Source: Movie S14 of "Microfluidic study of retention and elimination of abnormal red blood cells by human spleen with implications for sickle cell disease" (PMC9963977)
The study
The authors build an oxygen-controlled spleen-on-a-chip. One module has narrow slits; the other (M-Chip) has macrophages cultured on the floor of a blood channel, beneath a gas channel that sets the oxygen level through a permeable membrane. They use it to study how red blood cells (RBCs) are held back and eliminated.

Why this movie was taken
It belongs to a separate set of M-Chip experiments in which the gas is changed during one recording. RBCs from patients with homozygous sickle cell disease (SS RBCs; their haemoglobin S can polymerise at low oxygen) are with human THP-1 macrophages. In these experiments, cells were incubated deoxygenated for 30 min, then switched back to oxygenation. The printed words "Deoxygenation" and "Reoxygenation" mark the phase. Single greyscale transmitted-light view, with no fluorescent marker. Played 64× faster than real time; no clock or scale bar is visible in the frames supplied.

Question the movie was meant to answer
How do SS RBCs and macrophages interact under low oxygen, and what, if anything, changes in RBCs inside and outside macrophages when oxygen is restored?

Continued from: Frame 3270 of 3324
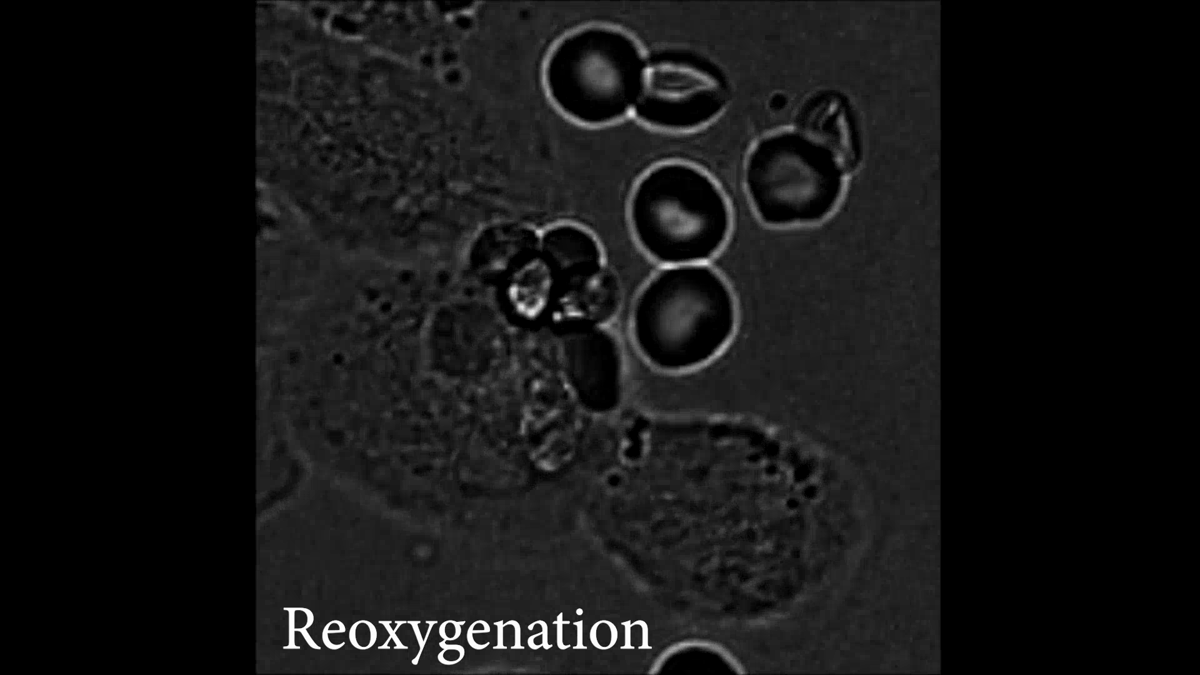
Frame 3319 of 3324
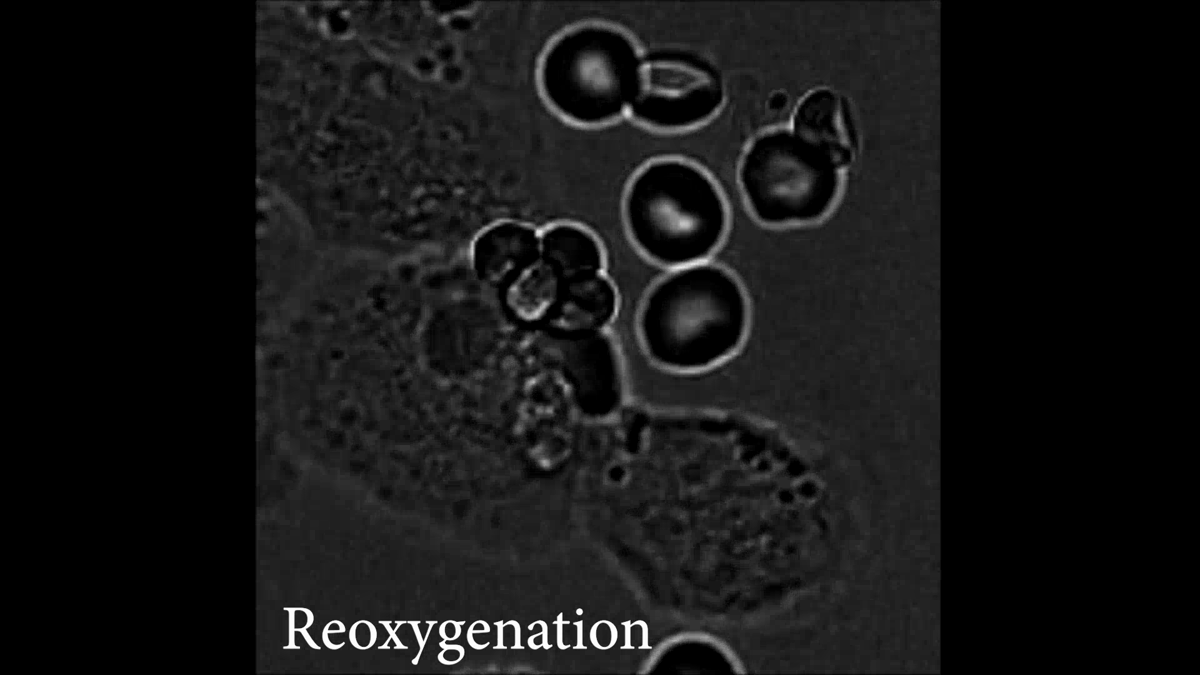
The lower free disc brushes the macrophage again and escapes, so reoxygenated red cells can still touch it without being held. The disc leans toward the bound cells and the second body by frames 3286-3295, its near side flattening, then swings clear by 3311-3319 and rounds up while still touching its upper neighbour. A soft cell with little polymer and no firm bond would behave this way.

All four clustered cells stay put, so melting the polymer has not undone their binding. The mottling and dimming I reported in two of them come and go with focus here, the rims returning at 3278 and 3319, so I withdraw them as signs of folding or partial enclosure.

The first oval, still pale, and the tapered second body stay at the large macrophage, and neither has broken up. The movie therefore ends with shape recovery in most red cells, continued retention of the bound ones, and probable but unproven engulfment of two. The cupped cells remain misshapen, perhaps through lasting membrane damage.

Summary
Low oxygen lets haemoglobin S polymerise and stiffen red cells, while macrophages bind and probably engulf some of them. At frame 1 most red cells are already jagged. One of two smooth cells tips over at 343-349 and lengthens by about a fifth by 421, consistent with delayed sickling. From about frame 1019 the large macrophage probably takes in that elongated cell, whose bright edge fades within the macrophage's outline. The other smooth cell is indented and becomes about a quarter narrower by 757.

The deoxygenation label has gone by frame 1177 and the reoxygenation label shows by 1249. The star-shaped cell loses its points between 1255 and 1267, the notched cell rounds too, and the probably engulfed cell begins shortening into an oval. The tangled mass and folded ridge resolve into small round cells, clustered with the once-smooth cell at the macrophage.

From about frame 1540 that once-smooth cell may also be engulfed, so both probable captures began as the two smooth cells. It ends as a tapered body at the macrophage's margin. Four others remain bound through frame 3319. Free discs drift, flatten on contact and round up again. Two cupped cells stay misshapen. The first captured cell pales but does not break up.

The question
The movie answers this partly. Recovery outside the macrophages is clear: free sickled cells lose their points within about 20 frames of the label (1249-1267) and become smooth discs, though two cupped cells do not fully recover (1520-3319). Cells bound to the macrophage also round up but are not released. Contact under low oxygen can be passing, as the notched cell shows, or can precede probable engulfment (862-1177). Related work found that hypoxia strengthens sickle cell adhesion to macrophages (PMC10752522).

Recovery inside a macrophage is suggested by the dark band that shortens to an oval (1255-1429). It remains unproven, because a transmitted-light view cannot exclude a cell above or beneath the macrophage. In another movie of this study, S15, an internalised sickled cell breaks into lobes after reoxygenation; here no such break-up is established. One field, without an unsickled control or membrane marker, also cannot show that sickling caused the binding.

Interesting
1. The bound cells are only about two-thirds as wide as the free discs (1429). One of the five, later the second capture, began as a full-sized disc and narrowed while ruffled material lay against it (679-757), so for that cell small size was not its starting state. The macrophage may have removed or covered membrane, or the cell may have turned or become more spherical. The size difference is clear, its cause uncertain. Labelling red cell membrane and measuring volume and surface area in 3D would test this.

2. Four cells stay bound after reoxygenation, while a free disc repeatedly touches the macrophages and escapes (2850-3319). Bonds or surface changes formed while sickled may outlast the polymer. I am confident of the contrast, but not its cause. Staining for phosphatidylserine, IgG and the mannose glycans reported on sickle red cells (PMC7979802), receptor blockade, and adding cells only after reoxygenation would test it.

3. The first captured body loses most of its darkness between about 2300 and 2420 while the free discs' rims hold steady, then regains a little after 2930. Haemoglobin loss during digestion could start this, but the partial return suggests that depth or orientation contributes, so confidence in digestion is low. Imaging haemoglobin absorption, with a phagosomal pH sensor and confocal membrane labels, would separate them.

